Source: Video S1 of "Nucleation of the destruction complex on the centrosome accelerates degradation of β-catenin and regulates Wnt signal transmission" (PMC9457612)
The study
The authors tag proteins of the Wnt pathway at their own genes by CRISPR in human 293T cells, film them live, and use drugs, Wnt ligand, light-controlled proteins and simulations to ask how the destruction complex, the protein assembly that regulates β-catenin stability, is organised in the cell.

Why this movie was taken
It is part of the first description of β-catenin in live cells. 293T cells carry tdmRuby3 knocked in at the CTNNB1 gene, so the grey signal reports β-catenin made at its normal level (brighter means more). Left panel: DMSO, the solvent control. Right panel: CHIR 99021, an inhibitor of the kinase GSK3β, used at 10 µM. The two panels are different fields of cells. Live spinning-disk confocal imaging at 37 °C. White arrows, added by the authors, mark β-catenin puncta. Printed clock: 0 to 23 hr, 146 frames; the exact frame interval and the moment of drug addition are not stated. No scale bar is given.

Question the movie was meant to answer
How do the level and distribution of β-catenin, including any puncta, behave over time in individual cells with CHIR compared with DMSO?

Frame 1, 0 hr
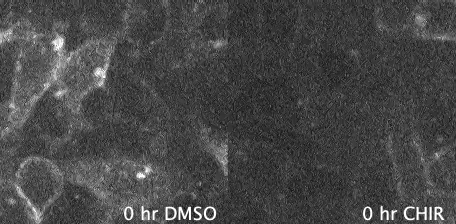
These 293T cells hold β-catenin in two main pools. One binds cadherins at cell-cell contacts and is comparatively stable; the other is made continuously in the cytoplasm and destroyed within minutes to hours. From other work, the scaffolds Axin and APC bring soluble β-catenin to CK1α and GSK3β, which phosphorylate it in turn so that β-TrCP can ubiquitinate it for the proteasome. Wnt normally blocks this step, letting β-catenin build up and enter the nucleus to drive TCF/LEF target genes. CHIR bypasses the receptor and inhibits GSK3β directly, so the movie tests whether β-catenin then accumulates, and whether it stays diffuse or gathers in puncta where the complex may sit.

At the start both fields look like cells with destruction running: tdmRuby3-β-catenin outlines cell borders, while most interiors are dim. In the CHIR field only faint borders rise above noise, so little accumulation has occurred, whenever the drug went in. Several control cells are brighter, with some cytoplasmic signal and compact bright spots; these could be destruction-complex assemblies, but also vesicles or aggregates, and one frame cannot separate them. Because the fields start unequal, probably through cell-to-cell variation, each should be judged against its own beginning.

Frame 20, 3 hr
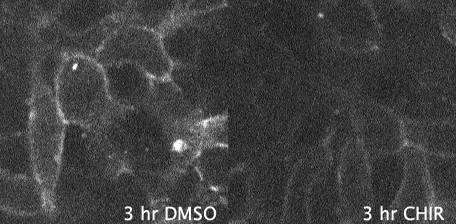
Β-catenin in the CHIR cells has not yet built up clearly. Their contacts now form a more complete, still faint network meeting at a shared vertex, but the interiors stay close to background. If GSK3β is already inhibited, this lag is plausible: blocking destruction adds no protein at once, so the soluble pool must fill at the rate of new synthesis. The clearer borders could mean more β-catenin bound to cadherin, but cells shifting and packing into the focal plane would look the same.

The control cells move and re-form neighbour contacts while keeping β-catenin mainly at their edges, as expected if soluble protein is still being destroyed. They also carry compact bright spots without drug, so such spots do not require GSK3β inhibition. One large spot, in a bright cell, seems to last from within the first hour to now, suggesting a durable structure, though a vesicle or aggregate remains possible. The CHIR field has a counterpart: one compact punctum shows in successive views from 1 hr, is missing from two soon after 2 hr, then returns at nearly the same place just inside a faint cell outline. Leaving the optical section would explain that gap. It is there before any diffuse rise, so it is not a product of accumulation.

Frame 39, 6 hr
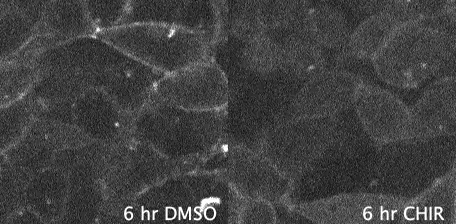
Β-catenin is now beginning to build up in the interiors of some CHIR cells. From 4 hr a tapered cell beside the central vertex and a cell at the lower edge become slightly brighter than the dark gaps beside them, and by 6 hr several neighbours stand out as whole, faintly bright bodies rather than outlines. This fits GSK3β inhibition sparing newly made protein from degradation, so that the soluble pool rises beyond what cadherin holds at contacts. The filled cells show no obvious dark nucleus, so β-catenin may be entering it, but without a nuclear marker this is a guess. Adjacent areas stay dark, perhaps because those cells respond more slowly, lie out of focus or are absent.

One CHIR punctum proves durable: it is seen in most views from 3 to 5 hr, moving with a single rounded cell, and turns faint soon after 5 hr as that cell's interior brightens. It may be dispersing, losing contrast or leaving focus. Smaller puncta are still present in CHIR cells at 6 hr, so inhibition does not visibly abolish them, though their identity remains open. Control cells keep exchanging neighbours, with β-catenin mainly at borders and scattered puncta, and show no comparable interior rise.

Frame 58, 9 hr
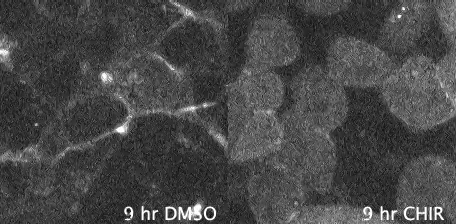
Β-catenin now fills nearly every CHIR cell in view. The rise spreads from a few cells at 7 hr to most by 8 hr, and interiors now almost match the borders, which show only as thin lines between touching cells. Soluble β-catenin has probably outgrown the cadherin-bound pool, as expected if synthesis continues while GSK3β no longer marks it for destruction. The signal crosses whole cells without a dark nucleus, strengthening the case for nuclear entry. Dark areas I took at 6 hr for slow cells may partly have been cell-free gaps.

The CHIR cells also become rounder and more compact. Thicker cells fill the optical section better, but a still-elongated cell was already bright at 7 hr, so shape alone cannot explain the rise.

Puncta persist under CHIR: a bright spot appears at 7 hr, and one cell holds a close pair at 9 hr. They are few, so most of the added protein is diffuse. Control cells still keep β-catenin mainly at contacts.

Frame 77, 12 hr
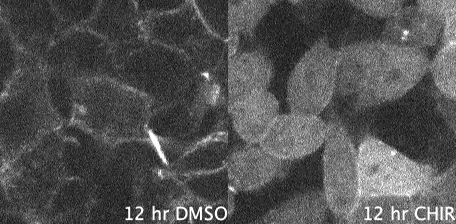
Β-catenin keeps accumulating in the CHIR cells: a typical interior is about 60% brighter than at 9 hr, so synthesis still outpaces removal. The level differs between cells. One that comes into view soon after 9 hr is already brighter than its neighbours and stays so while it changes from angular to round and back, so shape does not explain its signal; its knocked-in allele may be more active, or more copies may be tagged.

The most obvious puncta sit in cells that lag. From 10 to 11 hr a very bright body lies at the tip of a cell whose diffuse β-catenin is only about two-thirds to four-fifths of the typical level, and a second, followed in successive views from about 10 hr, ends in another dim cell. Puncta placed where β-catenin is still being destroyed would give this pattern, but so would weaker tagged expression, and the first body often touches a neighbour, so it could be junctional. The brightest cell carries only a small spot.

From about 11 hr several CHIR cells show small dark spots within an otherwise even interior. These are probably nucleoli that exclude β-catenin, which would mean the surrounding nucleoplasm is as full as the cytoplasm, the best sign yet of nuclear entry. Control β-catenin remains junctional, concentrated by 12 hr in one intense straight contact.

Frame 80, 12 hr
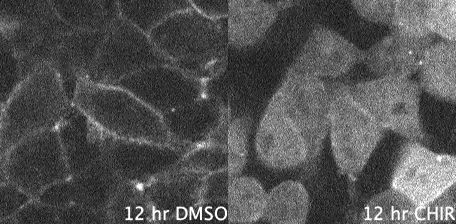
Β-catenin is still accumulating in the CHIR cells at about the pace of the preceding hours, although over this half hour the gain is only a few per cent and what changes most visibly is how the cells move. The brightest cell pulls away from its elongated neighbour, opening a gap, and goes from angular to domed and back while staying bright. Its level therefore looks like a property of the cell. Dark nucleolus-like spots persist in a neighbour as it moves and changes shape, supporting β-catenin filling the surrounding nucleus. Thin lines between touching cells show that the junctional pool remains.

Puncta are more changeable. The brightest cell's spot fades and returns, and a cell with only about two-thirds of the typical diffuse level goes from a close pair to one spot, then several scattered ones, then two. Movement through the thin optical section could explain this as well as assembly and loss. That dim cell again carries the most puncta, so little diffuse β-catenin and visible puncta keep occurring together.

Control interiors remain dim. The intense straight contact seen at the start of this interval is gone by the next view, so it was a transient feature, not evidence of a durable cadherin-rich junction. Several control spots sit on borders or vertices and could be junctional clusters.

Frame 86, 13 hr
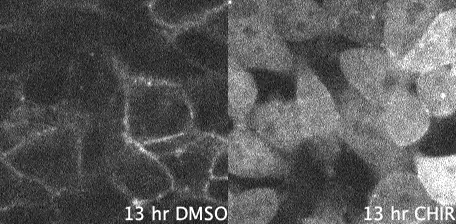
Β-catenin keeps rising in the CHIR cells: over this hour the typical interior gains roughly a tenth, so synthesis still exceeds removal and the soluble pool has not reached a plateau. The cells are also regrouping, spreading or moving into gaps. During this, one contact between neighbours brightens, then loses its intensity as they rearrange, so the junctional pool still remodels amid abundant soluble protein; overlapping membranes could contribute.

One CHIR cell becomes round and evenly filled, and soon afterwards two cells touch there across a bright border. This could be a division, but no chromosomes are visible and the second cell may have moved in. A nearby cell keeps its dark nucleolus-like spot while changing shape.

Small puncta recur in a dimmer CHIR cell, whose diffuse level is about 70% of the typical cell's, and a larger one appears in a rounded cell by 13 hr, still a tiny fraction of the signal. Control cells reshape too, one from a spindle to a compact polygon, but their β-catenin remains mainly junctional, so cell rearrangement alone does not produce the diffuse rise.

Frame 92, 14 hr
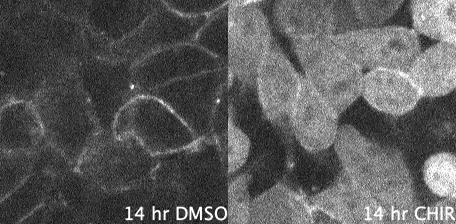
Β-catenin in the CHIR cells is high, diffuse and still creeping upward, by a few per cent over the hour, while its junctional pool becomes easier to see. Several contacts now outshine the filled interiors, including a line between two neighbours that fades as they shift and, by 14 hr, a rim around an oval cell, strongest where it touches others. Cadherin therefore probably still concentrates β-catenin at contacts amid abundant soluble protein, though steeper or overlapping membranes could add to the signal.

The brightest cell rounds from angular to a smooth disc and stays bright. This could be mitotic rounding or loss of adhesion; no chromosomes or division are visible. A dimmer cell bridging two groups narrows, then abruptly loses its upper attachment, widening the gap.

A few bright puncta appear early in the interval in the same kind of cell as before, one with about 70% of the typical diffuse level, but are not seen there by 14 hr, through disassembly or movement out of focus. Control cells also remodel contacts, yet their interiors remain dim, with puncta mostly at or near borders.

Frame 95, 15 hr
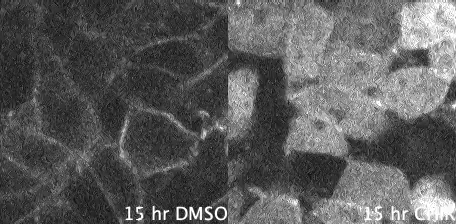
Β-catenin stays high and diffuse across the CHIR cells. Half an hour is too short to show its slow climb, but the typical interior is now about a third brighter than at 12 hr, so synthesis and removal are not yet in balance. Nucleolus-like dark spots now mark several cells, supporting nuclear filling, while contacts keep remodelling. The bright rim around the oval cell shrinks to its upper contact and then largely fades as the cell broadens and settles among its neighbours, so that enrichment was brief. A broad, dimmer cell below draws a peak out toward this group, thins it to a strand, then loses it and leaves a smooth edge. This is probably a protrusion or adhesion that failed under tension.

The brightest cell enlarges, then shows a dimmer upper part by 15 hr, perhaps as it spreads thinly or another cell overlaps it; no division is visible.

Bright spots in the CHIR group lie mainly where cells meet, so they could be junctional clusters. The control's bright border punctum fades and is gone by 15 hr, through dispersal or loss of focus, while one cell's rounded outline becomes polygonal around a still-dim interior.

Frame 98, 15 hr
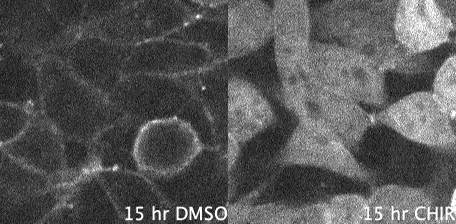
The control cell that had just become polygonal now rounds into a nearly circular body with a continuous β-catenin rim, while its interior stays dim. Rising cortical tension, perhaps at mitotic entry, could do this, but no chromosomes or division are visible, and its earlier shape changes also fit ordinary remodelling. Either way, rounding does not fill a control cell with β-catenin, strengthening the case that the diffuse pool under CHIR comes from blocked destruction rather than cell shape.

In the CHIR cells that pool stays high, with no change measurable over so short a time, and nucleolus-like dark spots persist. The oval cell's broad contact with the central group narrows to a point, drawing the cell into a teardrop. A bright β-catenin spot sits at this narrow attachment, probably cadherin adhesion concentrated under tension. A central cell below stretches a long tail toward the lower cells.

Control puncta again lie mainly along borders, including a short row on one contact, so many may be junctional clusters rather than destruction complexes.

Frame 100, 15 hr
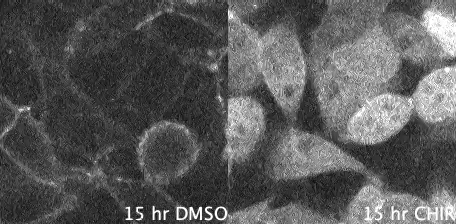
The CHIR cells break some contacts and strengthen others, while their soluble β-catenin stays high. The teardrop cell keeps its point attachment to the central group and closes the gap, first overlapping or pressing broadly against the group, then compacting into an oval with a bright β-catenin strip along part of the shared border. The tethering junction probably held and was extended, with cadherin gathering β-catenin there. Its other side narrows to a small contact with its neighbour, again marked by a bright spot. The oval cell looks brighter as it compacts, perhaps because it is thicker in the optical section rather than holding more protein.

Elsewhere, the long cell peels away from the central group and tapers to a spindle, while the tailed cell below also separates from the group.

The control cell stays round without visibly dividing. Its rim dims but its interior does not fill, so β-catenin leaving the rim or a focus shift are both possible.

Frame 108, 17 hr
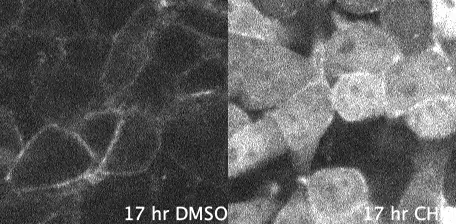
The round control cell has divided, which settles the earlier question: its rounding was mitotic. By the first 16 hr view, two smaller round cells sit either side of where it was, each with its own β-catenin rim and joined at a small contact. Within the hour they stretch into lens shapes, flatten and rejoin the junctional network, probably by rebuilding cadherin contacts with their neighbours. One daughter turns slightly hazy as it flattens, probably because the optical section grazes its membrane, but both interiors stay far dimmer than any filled CHIR cell. Even rounding and division therefore do not produce the diffuse pool seen under CHIR.

In the CHIR cells that pool is still growing: a typical interior gains about a tenth during the interval and is now about 1.5 times its 12 hr level. Nucleolus-like dark spots persist. The tailed cell briefly meets the oval cell, then separates and settles into the lower group, opening a wide gap. Meanwhile β-catenin brightens along the oval cell's contacts and in spots at nearby junctions, then weakens as cells repack. These spots therefore look more like remodelling junctions than destruction complexes, though the label alone cannot prove it.

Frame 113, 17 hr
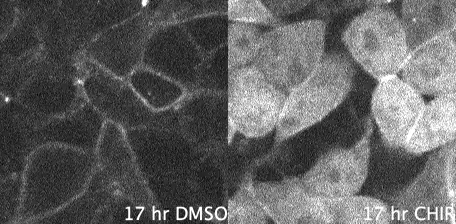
The CHIR cells keep their soluble β-catenin high with no clear further rise, while the junctional pool concentrates where contacts change. The oval cell starts broadly joined to its neighbours, then lengthens as a gap opens between it and two of them. Its contact with the cell above shrinks to a short, intense β-catenin cap, probably cadherin crowded into a smaller, tense junction. At its contact with the neighbour below, a spot brightens into a blob and then lies along a straight bright border. Membrane tilt could contribute, but a spot resolving into a border again favours junctional clusters over destruction complexes. The cell beside it loses its attachment to the oval cell and swings against the opposite group.

Control cells also repack: one ends as a small polygon with a bright rim and dim interior. A small spot inside it, clear of the border, is a better destruction-complex candidate than junctional spots, but it is clear only in the last view, and a vesicle is possible.

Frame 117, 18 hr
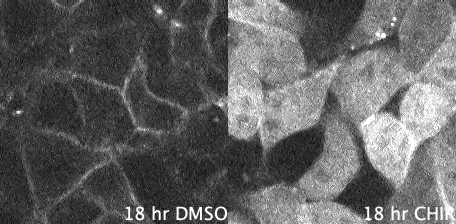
The CHIR cells close gaps and re-form contacts while their diffuse β-catenin stays high, now about 1.6 times its 12 hr level. The elongated cell of the left group extends its tip to the cell above the oval one and keeps that contact, while the lower tailed cell stretches up toward the same meeting point. The oval cell keeps its intense cap as its straight contact with its neighbour shortens. That neighbour then rounds up beside it, and the oval cell becomes kite-shaped, with β-catenin bright along the remaining contact. Adhesion probably persists there under changing tension.

A dimmer CHIR cell moves into view above, already carrying a cluster of compact, very bright puncta that stay together and move with it over successive views. They are not strung along a bright border, making them better destruction-complex candidates than the junctional spots, though vesicles or aggregates remain possible. As at 12 to 14 hr, the puncta lie in a cell with less diffuse β-catenin than most. If they are complexes, GSK3β inhibition does not abolish them.

The control's small internal spot did not persist, weakening that candidate. Its rim stretches into a peaked polygon around a dim interior.

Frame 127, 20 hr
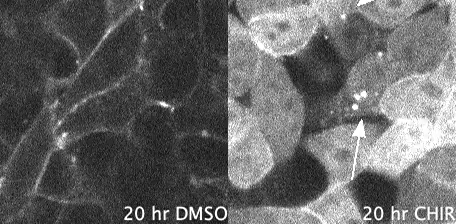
The puncta cluster in the dimmer CHIR cell proves durable: β-catenin stays concentrated in several compact bodies from 18 to 20 hr while the cell moves down into the gap beside the central group. The bodies spread apart, then end mostly as a tight knot with one spot farther off, so they move within the cytoplasm rather than being fixed to a junction. Fusion or splitting cannot be resolved. The authors' arrows mark these and smaller spots in a dim cell above, strengthening them as destruction-complex candidates that persist despite GSK3β inhibition, although the β-catenin label alone cannot identify them.

Diffuse β-catenin gains only a few per cent over these two hours, so the pool is approaching a plateau as removal catches up with synthesis. The puncta-bearing cell remains at about four-fifths of the typical level. Its complexes may still be destroying β-catenin, or the cell may express less tagged protein or be thinner in the section. The left group's elongated cell withdraws its tip, briefly meets the tailed cell, then compacts as that cell joins the central group.

Another control cell rounds with a continuous rim, its interior still dim; repacking hides its fate. Control contacts later form long lines.

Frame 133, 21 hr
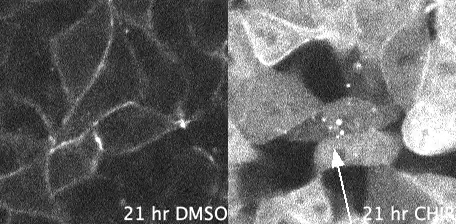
The puncta persist in the CHIR cells as compact β-catenin bodies that keep rearranging within the cytoplasm. In the dimmer cell, three large bodies give way to a mix of large and small spots, most numerous partway through, then to one dominant spot with smaller companions. Bodies could be merging, splitting or leaving the optical section; following them singly is not possible. The neighbour below closes the gap and presses against this cell, yet the cluster does not spread into a line along their border, which favours a cytoplasmic assembly. The dim cell above, the darkest in the group, carries a close pair plus a separate spot as it narrows. β-catenin has been found at centrosomes in other work (PMC4880864, citing photobleaching there), so a pair could mark them, but no centrosome label is present.

Diffuse β-catenin stays high and has stopped rising measurably, and a very bright cell rounds up without visibly dividing.

Control interiors remain dim. Intense β-catenin streaks follow short contacts through several views as cells repack, one ending at a vertex, so these are probably junctional clusters.

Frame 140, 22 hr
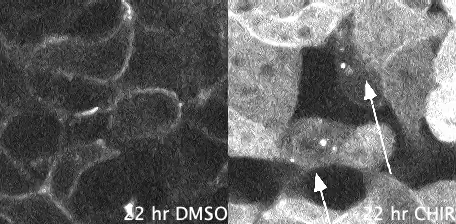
The puncta-bearing CHIR cell keeps β-catenin in discrete bodies while their number and spacing change within the hour. Several spots give way to two large ones, then to a scattered set. Two bodies next lie touching as a doublet, and by 22 hr one dominant spot with a small companion remains. That order suggests coalescence, as expected for a liquid-like assembly, but one body leaving the optical section would look the same.

Small puncta also line the border with the brighter neighbour as the two cells slide past each other, so some may be junctional. The very dim cell above keeps one bright spot, at times with a companion. Both cells hold less diffuse β-catenin than their neighbours, the lower one only about two-thirds of the typical level. In the brightest cells the diffuse signal nears the top of the display range and would hide such puncta, but cells of ordinary brightness should reveal bodies this strong, so masking is not the whole explanation. The diffuse pool stays high.

In control cells the intense vertex spot fades as contacts there separate, and the adjoining cell becomes oval with a dim interior, supporting a junctional cluster.

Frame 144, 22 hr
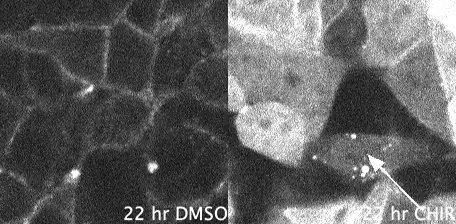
The CHIR cell with puncta keeps its β-catenin bodies but redistributes them, with no lasting merger. One dominant body and a small companion give way to several scattered spots. Two elongated bodies then lie near the lower edge, followed by a tight cluster of one large body with smaller satellites. This weakens my coalescence reading: bodies may merge and split, or move in and out of the optical section. Another spot stays for several views on the edge facing the open gap, where no neighbour is visible, so it is unlikely to be junctional. The dim cell above withdraws from the gap; its spot blurs, sharpens, then is not seen as the cell narrows, which fits focus changes as well as disassembly. Diffuse β-catenin stays high in surrounding cells.

Control cells repack into polygons with straight junctions and dim interiors. Their bright contact streak shortens to a spot that stays at a border, again suggesting junctional remodelling. A separate large body persists near a dim cell; its identity remains open.

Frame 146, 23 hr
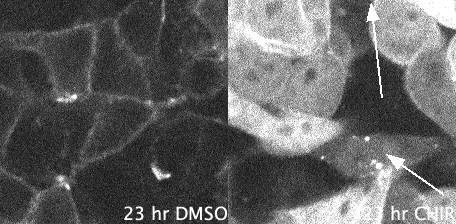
The CHIR cells end the movie with β-catenin high and diffuse, while the dim cell keeps a few compact bodies and only about 60% of the typical diffuse level. Its main cluster goes from one large body with many satellites to two or three spots, so again they could be merging or leaving focus. Two outlying puncta are steadier. One stays on the edge facing the gap, and another stays near the cell's tip as the bright neighbour lengthens and slides over that end, without spreading into a line. Both are therefore probably not junctional clusters. The bright neighbour keeps its paired nucleolus-like dark spots while stretching, again consistent with a filled nucleus.

Control β-catenin stays junctional around dim interiors. One border spot lengthens into a streak along its contact, as expected for cadherin clusters. The separate large body unfolds from compact to angular, so it is probably folded membrane or an aggregate rather than a liquid-like complex.

Overall, GSK3β inhibition raises soluble β-catenin without abolishing puncta, and the cells that keep clear puncta accumulate less. This fits cells whose destruction complexes resist the drug, though weaker tagged expression could also lower the pool, and Axin or APC labels are needed to identify the bodies.

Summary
In these 293T cells, β-catenin is shared between cadherin junctions and a soluble pool that the destruction complex keeps low. Control cells hold this pattern for 23 hr: β-catenin outlines contacts around dim interiors, even as cells exchange neighbours and one rounds (15 hr) and divides (by the 16 hr views). In CHIR cells, only faint borders show at first. Diffuse signal appears in a few cells between 4 and 5 hr and fills nearly all by 9 hr, as expected if GSK3β inhibition spares newly made protein. It keeps climbing to about 1.3 times its 12 hr level by 15 hr, 1.5 times by 17 hr and 1.6 to 1.7 times by 20 hr, then stays flat to the end. From 11 hr, dark nucleolus-like spots suggest that β-catenin also fills nuclei. Junctions persist and remodel. Compact puncta recur throughout, and from about 9 hr they lie mostly in the dimmer CHIR cells.

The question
For level and diffuse distribution, the movie answers clearly within these two fields: CHIR cells change from faint borders to filled interiors that rise until about 20 hr, while control β-catenin stays mainly junctional. Cells differ in level, and entry into the nucleus is inferred.

For puncta, the answer is partial. They occur in both conditions, many at contacts. Under CHIR, one cell keeps a punctum for much of 1 to 5 hr, a dim cell carries puncta at 12 to 14 hr, and mobile, non-junctional bodies last from 18 to 23 hr in a cell with about 60 to 90% of the typical diffuse level (arrowed from 19 hr). Inhibition therefore does not abolish them, and cells with clear puncta accumulate less. The authors' legend reads this as resistance to β-catenin accumulation; the movie shows the association in a few cells, not its cause, nor whether the bodies are destruction complexes.

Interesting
1. Low diffuse β-catenin and visible puncta go together. A bright pool can hide puncta in the brightest cells, but puncta this strong should still show in cells of ordinary brightness, and few do. Complexes that resist CHIR, or weaker tagged expression, could explain this. I am confident of the association here, unsure of the cause. Tagging Axin or APC as well, with a second marker of expression and 3D stacks, would separate these.

2. Diffuse β-catenin becomes visible only after 4 to 5 hr. Slow synthesis, late drug addition or partial inhibition could each explain this. In the companion movie, light-activated Lrp6 in tagged 293T cells also takes about 3 to 4 hr to give a visible rise, so slow filling probably contributes. The long climb also fits other cells: in HAP1, tagged β-catenin reached no plateau at a high CHIR dose (PMC8341982). Recording drug addition and varying dose, with a GSK3β activity reporter and a synthesis block, would test it.

3. Under CHIR, β-catenin still brightens at shrinking or stretched contacts, despite abundant soluble protein. Tension may concentrate cadherin there; I am moderately confident of enrichment, less of tension, because membrane tilt can mimic it. Labelled cadherin plus a membrane marker, with laser cutting or myosin inhibition, would test this.

